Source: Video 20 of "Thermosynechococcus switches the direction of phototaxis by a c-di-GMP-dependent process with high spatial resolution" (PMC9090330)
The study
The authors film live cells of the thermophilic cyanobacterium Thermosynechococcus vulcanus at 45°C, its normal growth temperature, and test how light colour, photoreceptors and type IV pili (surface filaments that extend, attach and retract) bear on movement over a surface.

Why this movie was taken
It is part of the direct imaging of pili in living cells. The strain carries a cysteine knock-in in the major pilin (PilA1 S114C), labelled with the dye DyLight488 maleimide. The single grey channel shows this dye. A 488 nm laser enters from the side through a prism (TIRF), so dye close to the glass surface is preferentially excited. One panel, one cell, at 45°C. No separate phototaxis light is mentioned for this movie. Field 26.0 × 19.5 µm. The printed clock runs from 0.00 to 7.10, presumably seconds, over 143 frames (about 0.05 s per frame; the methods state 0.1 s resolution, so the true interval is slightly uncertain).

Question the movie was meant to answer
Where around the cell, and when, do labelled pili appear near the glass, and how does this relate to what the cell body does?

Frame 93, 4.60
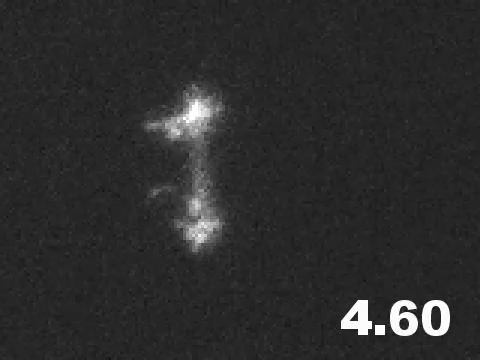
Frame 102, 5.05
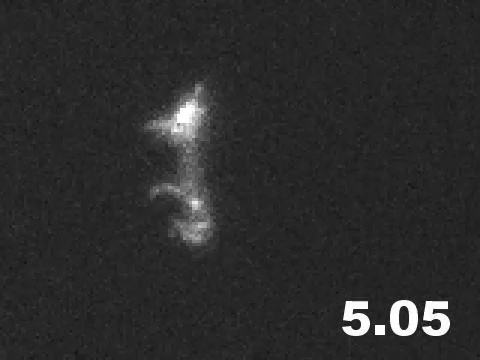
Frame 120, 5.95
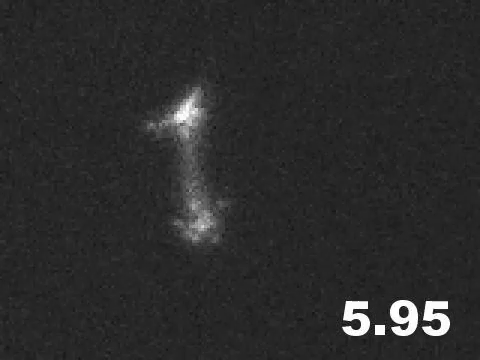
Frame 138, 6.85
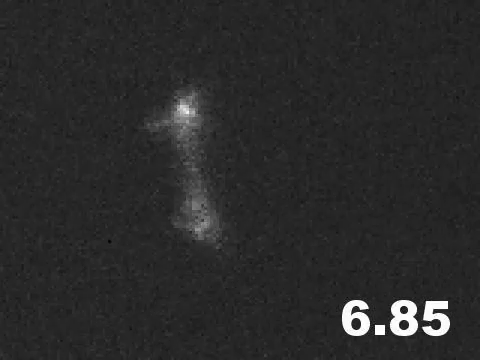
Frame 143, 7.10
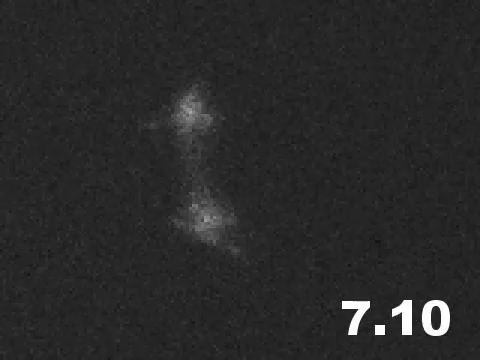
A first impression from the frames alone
Attached pili hold for nearly two seconds without shortening. The leading pilus keeps its tip in place and stays about 2.2-2.4 µm long from 5.05 to 6.85, whereas comparable held pili were shortened within tenths of a second earlier. Both poles stop together, and both keep leading-side attachments. Grip is therefore not the missing factor, unlike the 2.60-3.40 stall, so one cell shows two mechanistically different stalls. Candidates are motor pause or disengagement, balance against end-directed or trailing pili, or a filament simply adsorbed to the glass.

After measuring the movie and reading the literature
A gripping pilus stops shortening while cell stalls
In one bacterium, a surface filament that had been shortening as the cell advanced stopped shortening but kept its grip for nearly two more seconds, and early in that time a neighbouring filament was still being drawn in; why it stopped is untested.

The cause of this hold is untested: tension cannot be measured here, and the one timing test of load balance went against it. The hold itself is real, in one strand of one cell. The contrast with the earlier stall is not supported.

The leading pilus lands at about 3.8 s and its tip stays within one or two pixels for roughly 3.2 s. At first it behaves as a pulling pilus should: the body comes toward the fixed tip and the strand goes from about 3.95 to 2.5 µm. Advance stops at 5.10-5.15 s. Until 6.85 s the length slope is -0.02 ± 0.04 µm/s, with the tip in place in 37 of 37 frames and the strand still meeting the pole. Frames are not repeated. The body is not frozen: it creeps up and to the right.

The first reader held that grip was missing in the earlier stall. It was not: an oblique lower-pole pilus kept its tip fixed from 2.25 to 3.15 s, visible as a continuous strand at 2.4-3.1 s. So 2 of 2 stalls hold a fixed, unshortened leading strand, and in 2 of 2 another tip is drawn in at about 1.9 µm/s, within the paper's spread for retraction. In the later stall this covers only 5.4-5.8 s and a pilus by the lower half of the cell. It rules out a whole-cell shutdown for that time, not a pause of the upper pole, nor of the cell afterwards.

Two explanations are nearly level. Balance of load (40%) fits the end-directed strand and the creep, but that strand had been out since about 4.1 s and does not change at the halt; right-side strands come later. A motor pause at that pilus or pole (35%) is not excluded. A filament stuck to the glass (20%) is less likely because it had just shortened with the cell following. In Video 19 a tip sat still for about 1.8 s and was then drawn in, one event, with its link to the cell unseen during the hold.

The passages read do not report holding, and the figure panel of this movie ends at 3.75 s. The bead figures show no hold either. A twitching model already states that pili pulling against one another stall, with attachments of about 1-2.3 s, and stable stall under load is known in Neisseria. This is a single new example of a known kind, with a twofold uncertainty in the clock.

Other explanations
1. Pause or loss of the retraction motor at that pilus or that pole (about 35%). For: 1.8 s without shortening; no opposing strand appears at the halt. Against: nothing excludes it. The curved pilus drew in its tip at about 1.9 µm/s from 5.4 to 5.8 s, so retraction was not off in the whole cell then. But it lies by the lower half, the held pilus is at the upper pole, and I saw no clear retraction after about 5.85 s. A pause of the upper pole, or of the whole cell after 5.85 s, is not excluded.

2. Filament adsorbed on the glass, detached or no longer pulling (about 20%). For: Video 19 has static spots, one near x = 144 for the whole 10 s; the base inside the bright pole cannot be seen. Against: the strand had shortened with the body moving toward its tip, and still meets the pole. The Video 19 tip was later drawn in, but that is one event.

3. Shortening hidden by a change in cell height (about 5%). For: everything dims. Against: trunk x and length are flat and the trunk dims nearly as fast as the pilus.

4. 'Two mechanistically different stalls' (first reader): not supported; 2 of 2 stalls hold a fixed leading strand. Different causes are still possible.

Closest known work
Nearest, PMC11125545 (opened): model of P. aeruginosa twitching. Several attached pili can stall the cell, tension builds to the stall force and retraction stops; surface binding about 1.0-2.3 s, bound pili almost always taut. Same: the stall idea and the time scale. Left as new: one direct example in a labelled cyanobacterium of a strand that shortens, then stops with its tip fixed, while another tip is drawn in.

PMC4264779 (opened): N. gonorrhoeae model; retraction slows with load to a stable, indefinite stall. Differs: artificial, known load.

PMC12288463 (opened): cyanobacterial pili review; covers T. vulcanus sideways movement; passages returned describe no held pili.

PMC7690835 (opened): cyanobacterial review; no match for tug, stall, pause, opposing.

PMC11178785 (opened for terms): Sulfolobus; only references matched, citing Marathe 2014 on tug-of-war, which I did not read.

PMC5488941 (tried): Synechocystis pili in directional light; not available, untested.

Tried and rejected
- Error-function tip fit: noisy; replaced by a threshold relative to local brightness.
- End-directed strand reaching out just before the halt: not reproduced at a fixed threshold; withdrawn as support for load balance.
- Whole-cell motor shutdown through the hold: rejected for 5.4-5.8 s only.
- 'Two stall types': not supported.
- Repeated frames: rejected.
- Automatic track counts: kept as context only; they mix pili, cell edges and static spots.
- First Video 19 dot intensity box was misplaced (values near zero) and not used.

